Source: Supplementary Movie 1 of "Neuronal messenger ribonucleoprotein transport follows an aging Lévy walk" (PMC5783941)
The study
The authors image single β-actin mRNPs (mRNA with its bound proteins) in cultured hippocampal neurons from transgenic mouse pups, track them along dendrites and compare the tracks with theoretical models of particle motion.

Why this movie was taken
It is the example of the raw live imaging. The neuron is at 15 days in vitro, kept in HEPES-buffered saline at 37 °C; no drug treatment is stated for this movie. Endogenous β-actin mRNA is labelled with GFP, up to 48 GFPs per mRNA, so individual mRNPs appear as bright spots. Single panel, greyscale GFP signal, wide-field fluorescence with a 150× objective, one focal plane. Acquired at 10 frames per second for 60 s; the printed clock runs from 0.1 to 59.9 s. Some successive frames in the file may be repeats. Scale bar 10 µm.

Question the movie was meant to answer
How do individual β-actin mRNPs in the neuron behave over one minute, and do they differ from one another?

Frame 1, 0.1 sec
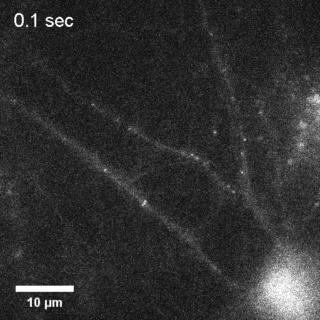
This is a hippocampal neuron that makes β-actin mRNA in its nucleus and distributes it along its dendrites, where local translation can supply actin for remodelling spines. Each transcript travels packaged with proteins as an mRNP. From other work, kinesin and dynein carry such mRNPs along microtubules in both directions, with long pauses when they are anchored or confined. In this mouse line the GFP is normally fused to a coat protein that binds stem-loops in the mRNA as dimers, so 24 loops would give the 48 GFPs. The recording will test whether mRNPs share one behaviour or switch differently between rest and runs.

At the start, the dendrites already hold a scattered, unevenly spaced population of mRNPs. One long dendrite carries two prominent particles, the one nearer the soma brighter and slightly elongated, perhaps two mRNPs close together or one with several mRNAs. A second process rising from the soma, and a thinner one that meets or crosses it, carry more, dimmer spots tens of micrometres out. The faint haze along the shafts is probably unbound GFP. The soma glows without resolvable particles, probably from free reporter concentrated in the nucleus plus out-of-focus light. The speckled patch beside it may be another cell. One frame cannot show which mRNPs are moving.

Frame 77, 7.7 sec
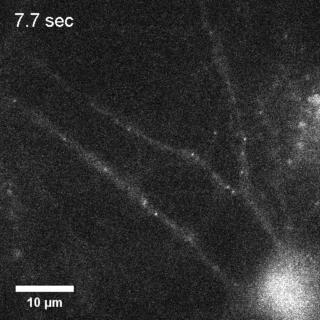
One β-actin mRNP leaves a resting site in the long dendrite and travels toward the soma, while most of its neighbours stay put. The bright, elongated signal nearer the soma already has two peaks about 0.6 µm apart, and from about 3 s a compact mRNP moves off on its somal side. It is about 2.2 µm away by 6.1 s, pauses there for roughly a second, then sets off again and lies about 2.8 µm out by 7.7 s. What stays behind keeps its brightness, which favours the earlier suggestion of mRNPs lying close together over a single particle that split.

The traveller averages about 0.6 µm/s, pause included. Both parts of the run point the same way, which diffusion of such a large complex would rarely produce, so a motor is probably pulling it, and the pause shows that even a run can be interrupted. Dynein or kinesin could do so, because dendritic microtubules have mixed polarity.

The paired mRNPs on the thinner process and those along the second dendrite barely shift, consistent with anchoring or confinement. Motor engagement therefore appears to be decided particle by particle.

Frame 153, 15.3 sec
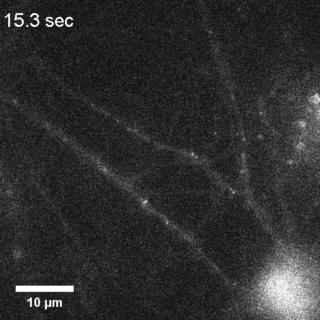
The travelling β-actin mRNP finishes its run toward the soma and comes to rest, so one particle has now gone from rest to directed transport and back to rest. It covers ground at about 1.2 µm/s until 9 s, then slows over the next 2 to 3 s and settles by about 12 s, some 5 µm from its starting site, where it stays through 15.3 s. So gradual a slowing in mid-shaft fits growing drag or tethering, for instance by actin or a local docking site, better than a motor simply falling off, but the movie cannot separate these.

The signal left behind holds its place and its brightness. It is elongated across the shaft and carries more light than the compact traveller, so more than one mRNP probably remains there.

In the pair where the thinner process meets the second dendrite, the member farther from the soma creeps about 0.7 µm toward its neighbour between roughly 11 and 16 s and dims, without joining it. Such a slow submicron shift could be confined motion with a change of focus. Other mRNPs hold their places, so long rests are still the commonest state.

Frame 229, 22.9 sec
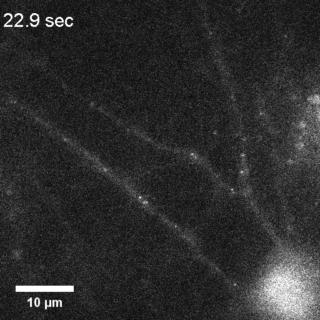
The β-actin mRNP that had stopped reverses and runs back away from the soma, so its earlier stop was a pause rather than an end point. It sets off at about 16 s, keeps a steady 1.5 µm/s, overlaps the residents of its original site at about 19.4 s and stops at 20.3 s roughly 1.2 µm beyond them, after more than 6 µm. Its pace is the same before and after the overlap, the residents do not shift, and the stopped mRNP is as bright as the traveller was. The likeliest reading is therefore that the traveller passed the residents, although identities cannot be proved where they overlap.

So sustained a return is again probably motor-driven, by an opposing motor or by a switch to a microtubule of opposite polarity. It did not stop at the site it had left, so a single docking point is not needed.

A second mRNP also starts to move, on a thin, short process that joins the soma on the side facing the speckled patch. From about 21 s it separates from a dimmer resident and shifts about 1.5 µm away from the soma by 22.9 s. The mRNPs on the other processes stay put, so the contrast between particles persists.

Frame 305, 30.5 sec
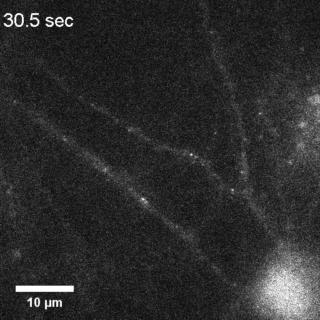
Most mRNPs rest, but two continue or take short moves. On the thin process facing the speckled patch, the mRNP that had just set off keeps moving away from the soma and reaches the edge of the field at about 24.5 s, leaving a dimmer mRNP at its starting place. This is a second particle in probable motor-driven transport, here outward if the process belongs to this soma.

In the long dendrite, the recent traveller stays about 1.2 µm beyond the residents until 29 s, then shifts 0.6 to 0.7 µm toward the soma in less than a second and stops again, so the signals lie about 0.6 µm apart at 30.5 s. Neither position drifted beforehand, and the shift is about as fast as the earlier runs, so a short motor step is plausible; a slip between two anchoring points would look similar. Nearness does not show that the mRNPs bind each other.

The signal at the dendrite's base, now resolved as two mRNPs about 0.8 µm apart, stays in place but has faded somewhat, perhaps from focus or bleaching. The pairs on the thinner process shift only slightly. Rest therefore remains the dominant state, interrupted by rare runs.

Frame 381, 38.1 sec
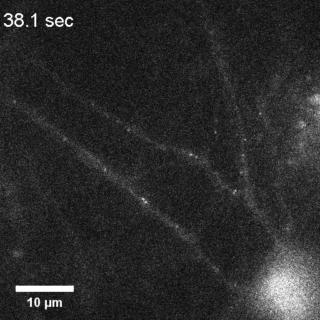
The mRNPs stay in a resting phase, and none makes a clear multi-micrometre run. In the long dendrite the recent traveller stays about 0.65 µm from the residents for the whole interval, so apart from its one short step it has rested for roughly 18 s. Such a long stay fits docking or confinement, though a motor that is bound but stalled would look similar.

Where the thinner process meets the second dendrite there are two mRNPs, resolved throughout. The farther one backs off slightly to about 0.85 µm from its neighbour, then at about 35 s shifts 0.7 µm within half a second and settles on the somal side, while the neighbour stays. A sudden small hop after seconds of rest suggests a brief motor step or a release from one anchoring point to the next, rather than smooth diffusion; it is far shorter than the runs in the long dendrite.

The two mRNPs at the long dendrite's base stay faint and in place. The close pair on the thinner process keeps its spacing of about 1 µm, so flickering between one and two spots there does not mean departure.

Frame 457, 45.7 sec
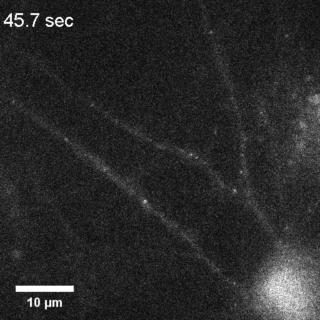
A β-actin mRNP enters the field along the thin process facing the speckled patch and runs toward the soma, ending the rest that had prevailed. It appears at the field edge from about 41.5 s, passes the resident mRNP there near 44 s without stopping or shifting it, and has covered roughly 4 µm by 45.7 s at about 1 µm/s. A motor is probably pulling it. It could be the mRNP that left along the same process some 17 s earlier, now reversed, or another one; what happened outside the field is unknown.

In the long dendrite the two signals draw together between about 40 and 44 s and overlap as one compact signal through 45.7 s. This approach takes seconds, unlike the earlier step, so slow drift in a small space is enough, and fusion of mRNPs is not needed. The recent traveller has stayed within a micron or so of here for about 25 s, whereas its stop nearer the soma lasted only about 4 s, so rests vary widely, which suggests release by chance rather than on a fixed timer.

The two mRNPs where the other processes meet remain about 0.5 µm apart and sometimes blur into one, and the close pair on the thinner process persists.

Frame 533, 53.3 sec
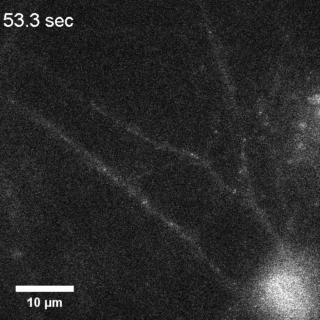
One β-actin mRNP of the long dendrite goes back to directed transport toward the soma. The overlapping mRNPs stay as one bright signal until about 48.8 s; then one separates and runs without interruption at about 1.5 µm/s, lying roughly 1 µm out at 49.5 s and stopping at 52.5 s after nearly 6 µm. The site it left dims but keeps a signal, as expected if others remain. The speed and straight course again point to a motor. It may be the earlier traveller, released after about 28 s near this site, but the overlap hid which one left.

It halts within about 0.7 µm of the earlier somal-side stop and about 1 µm short of a dim mRNP that has rested nearby for most of the minute. A recurrent docking place is possible, but two stops are weak evidence.

On the thin process facing the speckled patch, the inbound mRNP keeps running at about 1.1 µm/s, reaches the soma's margin by about 51 s and can still be followed into its glow. It crosses more than 9 µm without a clear stop. The mRNPs where the other processes meet only jitter in place, so release again appears particle-specific.

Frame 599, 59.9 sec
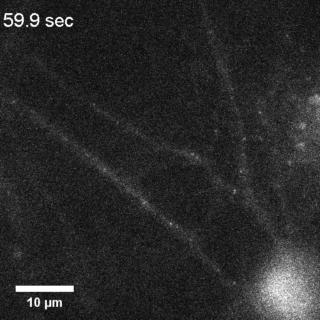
The β-actin mRNPs of the long dendrite end the minute at rest. The one that has just run toward the soma holds its new position, about 6 µm from the site it left, with at most submicron jitter through 59.9 s, so it has gone from transport back to rest. A separate, dimmer mRNP lies about 1 µm farther toward the soma and also stays. The signal left at the old site brightens modestly after about 57 s without moving, probably a change of focus.

The two mRNPs at the dendrite's base and another about 4 µm nearer the soma keep the places they have held all minute. The last stands out now, but it has been there throughout, so nothing needs to have arrived from the soma.

The inbound mRNP of the thin process becomes hard to separate from the soma's glow after about 54 s, so the movie cannot show whether it enters the cell body or passes across it.

The mRNPs on the other processes jitter and flicker in place. Over the minute, then, they do differ: most stay confined, while a few switch between rests of seconds to tens of seconds and short, probably motor-driven runs in either direction.

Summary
The neuron packages β-actin mRNA into mRNPs and holds them along its dendrites, where, from other work, local translation can supply actin. For the whole minute about twenty resolvable mRNPs stay within about a micron of where they started, including the pair where the two upper processes meet and the pair farther out on the thinner one.

There are exceptions at two places. In the long dendrite, one mRNP leaves a bright site holding two or more mRNPs at about 3 s, pauses briefly, and has travelled about 5 µm toward the soma by 12 s. At 16 s it reverses, runs outward at 1.5 µm/s, passes the mRNPs still at its site and stops 1.2 µm beyond them at 20.3 s. After a 0.6 to 0.7 µm step at 29 s and a slow approach by 44 s, one mRNP leaves the site at 48.8 s, runs nearly 6 µm toward the soma at 1.5 µm/s and rests from 52.5 s. On a thin process facing the speckled patch, an mRNP moves outward from 21 s and leaves the field at about 24.5 s; one enters there at about 41.5 s and runs at 1.1 µm/s to the soma's margin by 51 s. Such sustained runs are probably motor-driven.

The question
The mRNPs do differ: most remain confined, while a few alternate between rest and directed runs, in either direction, and at least one reverses. The movie answers this clearly for the particles in focus. Other recordings of these neurons agree: about 88% of β-actin mRNPs made no run in a minute without stimulation, and in stimulated neurons runs averaged about 1 µm/s with no preferred direction (PMC10946522). Identities are lost at overlaps and outside the field, few particles move, and flicker in one focal plane hides others. The motion models cannot be distinguished by eye; that needs tracking of many mRNPs.

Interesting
First, one mRNP reverses after about 4 s of rest. It could carry opposing motors or switch between microtubules of opposite polarity. The reversal is well supported; the mechanism is a guess. Imaging mRNPs with labelled motors and microtubule polarity, or inhibiting dynein, would help.

Second, moving mRNPs pass resting ones without stopping or displacing them, once in the long dendrite and once on the thin process. The resting particles are therefore probably held aside from the track, and the shaft is not blocked. Confidence is moderate, because the crossings overlap in the image. Two-colour mRNA labelling would follow each particle through them.

Third, some resting mRNPs make sudden shifts of about 0.7 µm, at 29 s in the long dendrite and at 35 s where the upper processes meet. These could be brief motor steps or hops between anchoring points near spines, ribosomes or actin patches. In axons of these neurons, β-actin mRNPs dock mostly where F-actin is dense (PMC9804286). Confidence in the shifts is high, in their cause low. A postsynaptic or actin marker, plus actin or microtubule depolymerisation, would test it.

